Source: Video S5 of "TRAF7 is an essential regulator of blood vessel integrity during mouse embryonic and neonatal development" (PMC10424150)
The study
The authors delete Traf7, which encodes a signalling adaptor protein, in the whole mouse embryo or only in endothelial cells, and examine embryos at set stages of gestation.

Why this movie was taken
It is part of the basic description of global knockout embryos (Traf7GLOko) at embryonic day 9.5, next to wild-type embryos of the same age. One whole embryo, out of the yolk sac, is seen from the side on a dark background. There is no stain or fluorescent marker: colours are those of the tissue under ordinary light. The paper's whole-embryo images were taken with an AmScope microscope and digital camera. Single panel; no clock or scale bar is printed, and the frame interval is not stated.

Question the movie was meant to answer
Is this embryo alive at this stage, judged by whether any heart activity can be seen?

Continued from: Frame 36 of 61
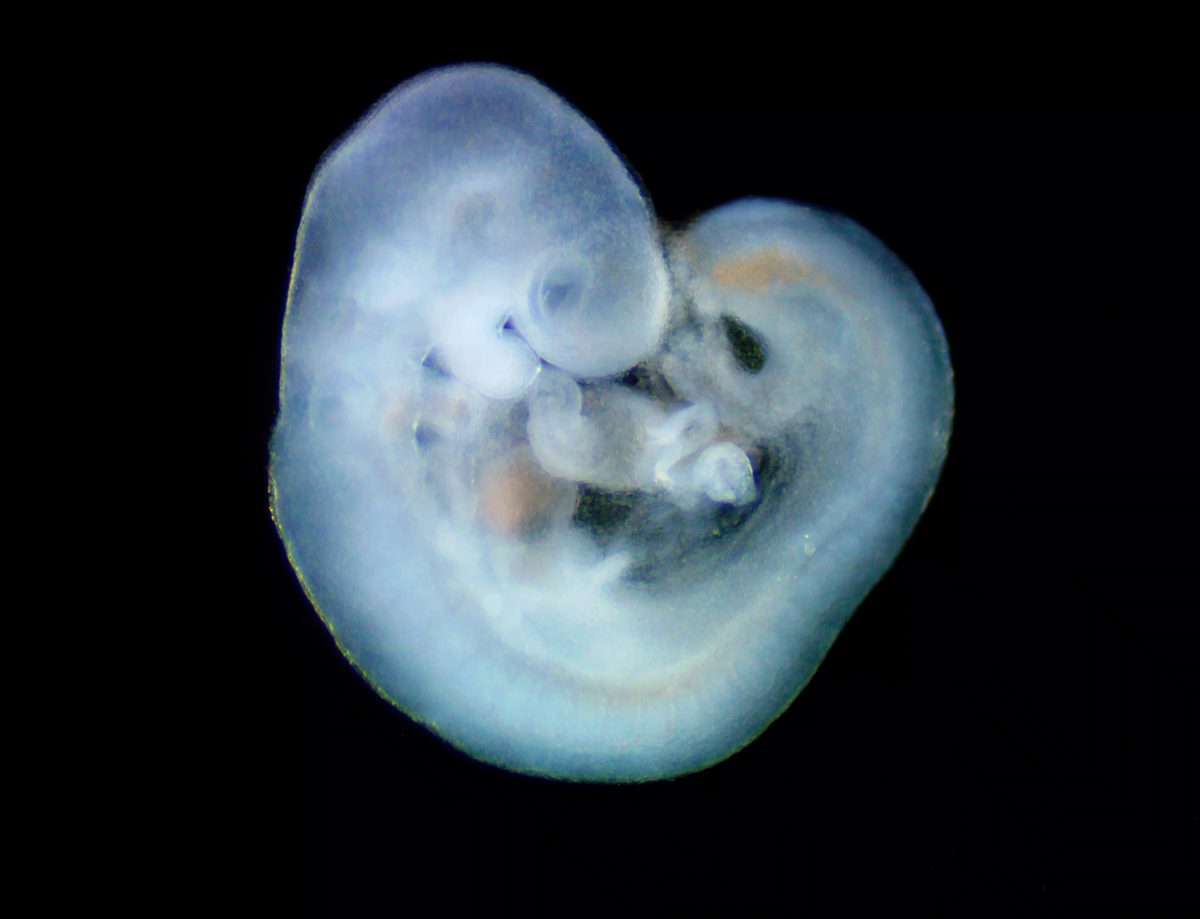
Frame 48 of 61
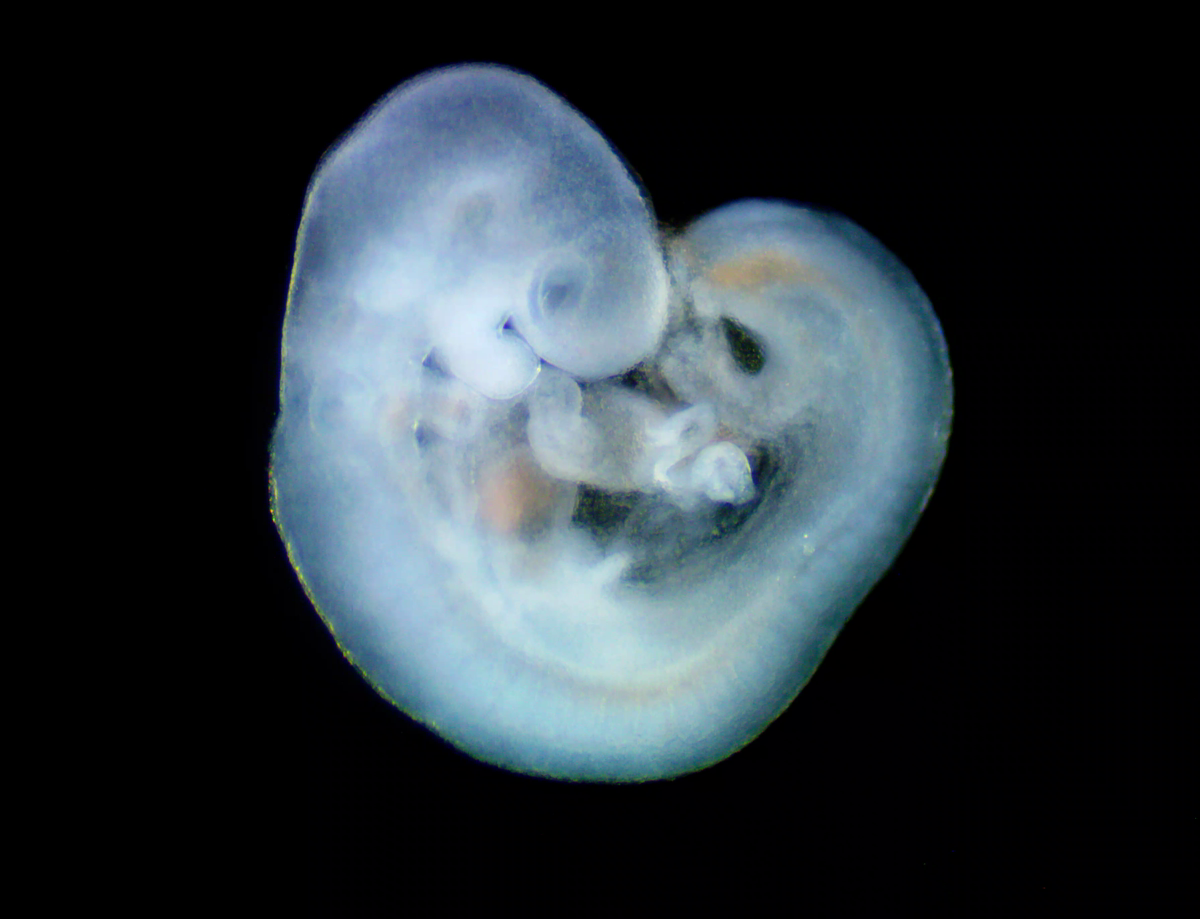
The heart beats twice more, at frames 40-41 and 46-47, and is now relaxing from the second. In both, the blood behind the ventricle gathers toward the ventricle as the neighbouring wall bulges, and one frame later the lower wall of the ventricle pulls in. The size of the movement has not declined since the early beats and the spacing is still six frames, so neither the pacemaker nor the contractile muscle is tiring. A heart seen only at the rest phase would look quiescent, because roughly two thirds of each cycle is spent nearly still.

The tail sits very slightly further inward, having been nudged at each beat. Its blood is still moving toward the tip relative to the tissue, but more slowly than at the start of the movie. The beats have not weakened in step with it, so the slowing more likely reflects local filling, falling pressure or the end of drainage through cut vessels than a failing heart. The trunk streak shows no movement, so strong throughflow is still not shown.

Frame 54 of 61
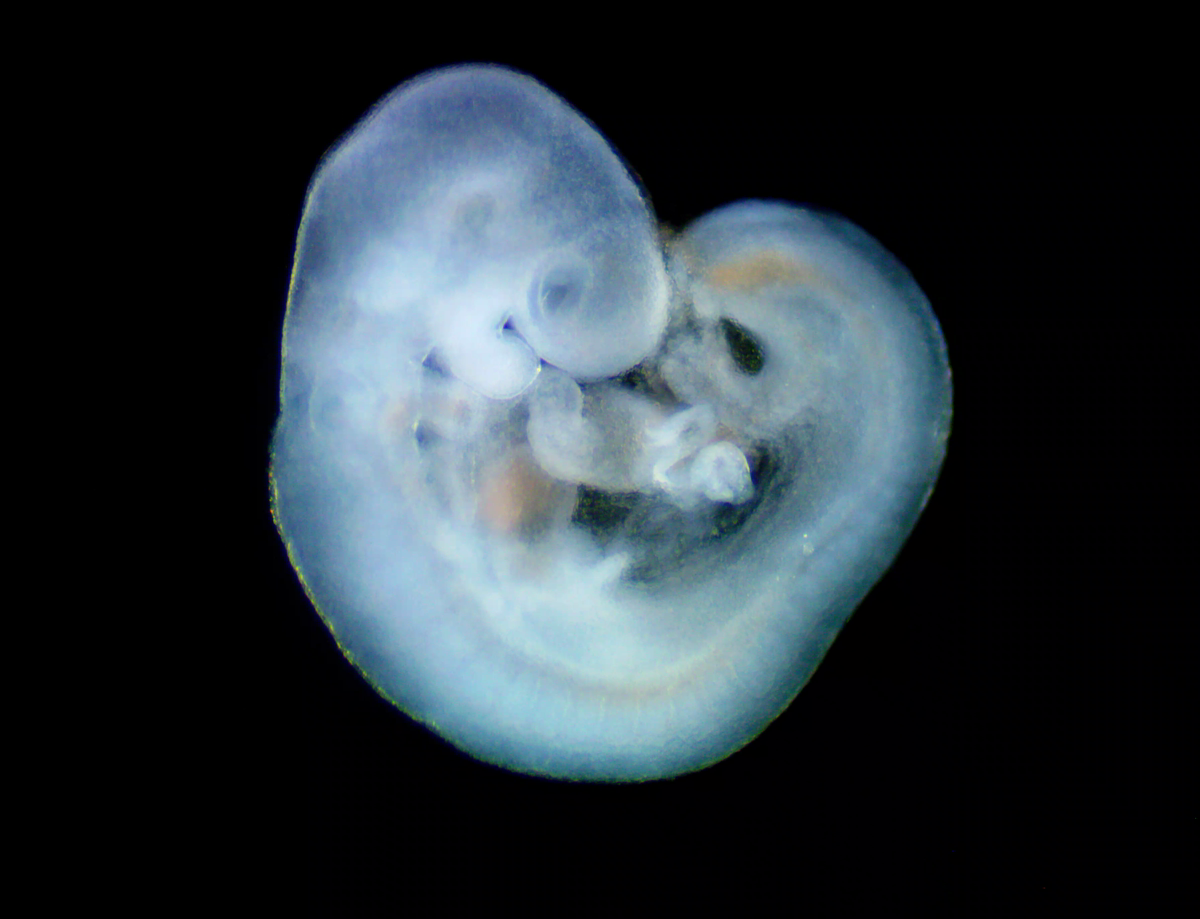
The heart beats once in this interval, on time. At frame 52 the blood behind the ventricle draws toward the ventricle and the adjoining wall bulges; at frame 53 the lower ventricular wall pulls in; by now both have let go. This is the repeated shortening of the heart wall that distinguishes a working heart from a still one. A rounded outline would not do so, because in other work cardiac jelly supports the overall shape of the early heart tube [PMC9409458], and haemoglobin stays inside primitive erythrocytes whether or not they are moving.

The chamber behind the ventricle keeps its blood between beats rather than emptying, which fits a small stroke and quick refilling. The blood in the tail now barely moves relative to the tissue, although the heart is beating as before. The tail blood is therefore a poor measure of whether the heart works. It may have come to rest because the vessel is full or has lost its outlet, while weak output, cooling and vessels opened at dissection remain possible reasons for the lack of visible throughflow in the trunk.

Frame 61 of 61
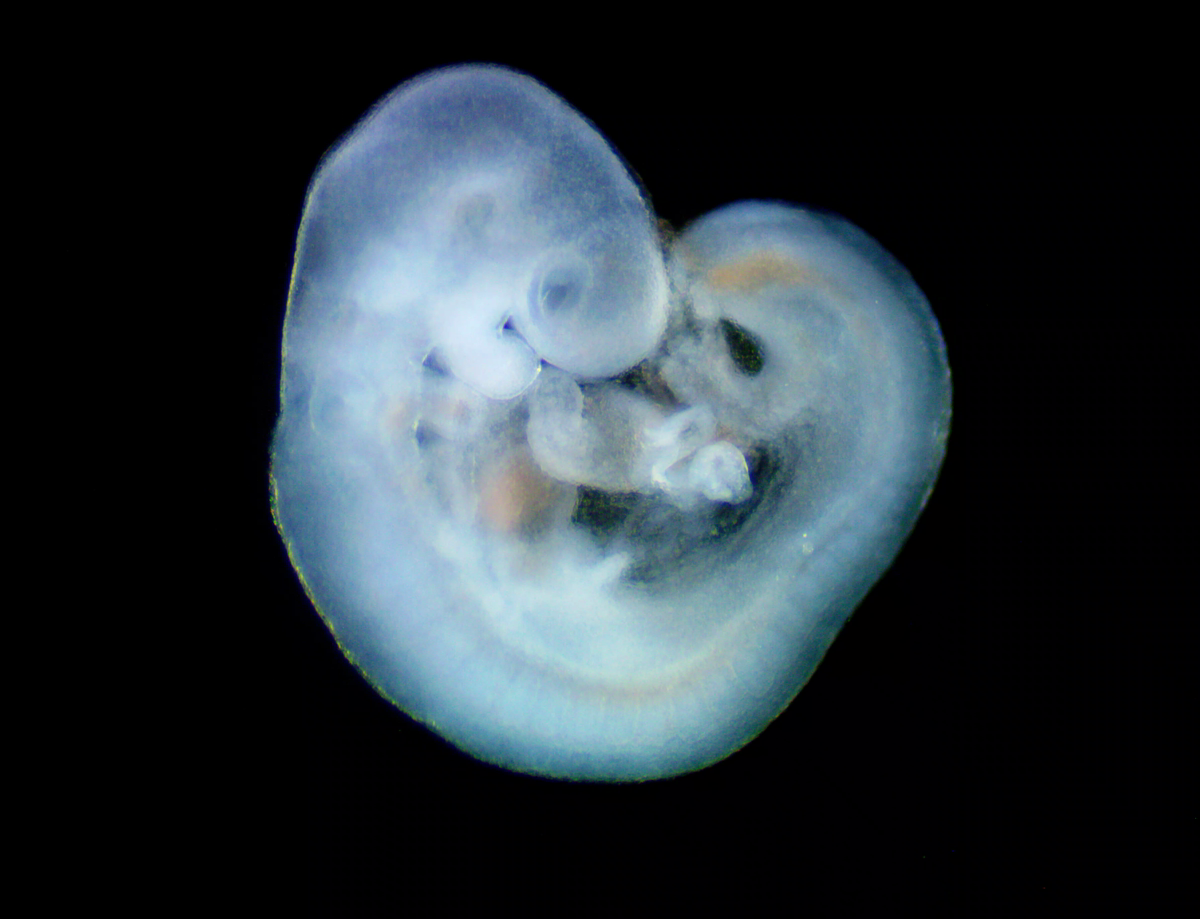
The heart is still beating at the end of the movie. Its last beat comes at frames 58-59, with the blood behind the ventricle again drawing toward the ventricle and the lower ventricular wall pulling in one frame later, and it has since relaxed to nearly the outline it began with. That makes ten beats, evenly spaced six frames apart and none missed, each in the same atrium-then-ventricle order.

On the question of life, the movie therefore gives a clear answer: the heart muscle is alive, its pacemaker-like cells fire regularly, and excitation probably passes from the inflow chamber to the ventricle each time. The strength of the circulation is less certain. The wall moves little, the trunk streak never visibly moves, and the slow movement of blood toward the tail tip earlier in the movie has nearly stopped without any change in the beat. Because the frame interval is not known, the rhythm cannot be turned into beats per minute, and a slow or shallow beat would in any case be expected in an embryo cooled and cut free at dissection. Nothing here points to a cardiac defect from loss of Traf7.

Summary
At about E9.5 the heart is a looped tube. Pacemaker-like cells at its venous end normally trigger contraction through atrium, ventricle and outflow tract, driving primitive erythrocytes through the aortae and yolk sac. This embryo, probably a Traf7 knockout, has turned and formed brain vesicles, eye, pharyngeal arches, somites and tail.

The heart beats ten times, once every six frames, from the beat at frame 4 to the one at frame 58. In each beat the blood behind the ventricle, probably in the atrium or sinus venosus, draws toward the ventricle while the neighbouring ventricular wall bulges; one frame later the lower ventricular wall pulls in. The heart then rests for about four frames. The movement is small, a few percent of the ventricle's width, but it does not fade. In the tail, blood creeps toward the tip, independently of the tissue: the trailing edge of the denser column covers about one seventh of the embryo's length by frame 35, then the flow slows and nearly stops. Blood in the trunk shows no visible movement. The tail itself is nudged slightly inward at each beat.

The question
Yes, the embryo is alive by the test used: it has a regular heartbeat that lasts to the end of the movie. The repeated beats at fixed spacing, the movement centred on the heart while the eye and jaw arch stay nearly still, and the constant atrium-then-ventricle order rule out drift or focus change. The four companion embryos, wild-type and knockout, also show rhythmic hearts, with a beat every four to six frames or so and wall movements of similar size, so this heart does not stand out as weak. A rate per minute cannot be given because the frame interval is unknown. The atrium-to-ventricle delay is known only to about one frame, and the movie does not measure output. The embryo's identity rests on file order.

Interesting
1. Blood in the tail moves toward the tip early on and then slows while the heartbeat stays the same. If the vessel is the dorsal aorta this is forward flow, but the movement shows no beat-timed steps, so drainage through vessels cut at dissection is as likely. The movement is clear; its driver is uncertain. Imaging inside the intact, warmed yolk sac with labelled erythrocytes, with and without stopping the heart, would separate these.

2. The body plan is well advanced and the heart is rhythmic, so if this is a knockout, loss of Traf7 does not prevent a conducted heartbeat at this stage. In other work TRAF7 is needed for blood vessel integrity, and its loss is lethal before birth [PMC12801879]; the first fault may therefore lie in the vessels rather than in heart muscle. I am confident of the beat, less so of this reading. Somite-matched littermates followed past E9.5, with vessel-leak tracers and measured stroke volume, would test it.

3. The tail settles inward by about one percent of the embryo's length, nearly all of it during beats rather than between them. Each contraction probably jolts the soft tail, which then fails to spring fully back. The timing is clear, the mechanics are a guess. Stopping the heart in wild-type embryos in the same medium should abolish the steps.

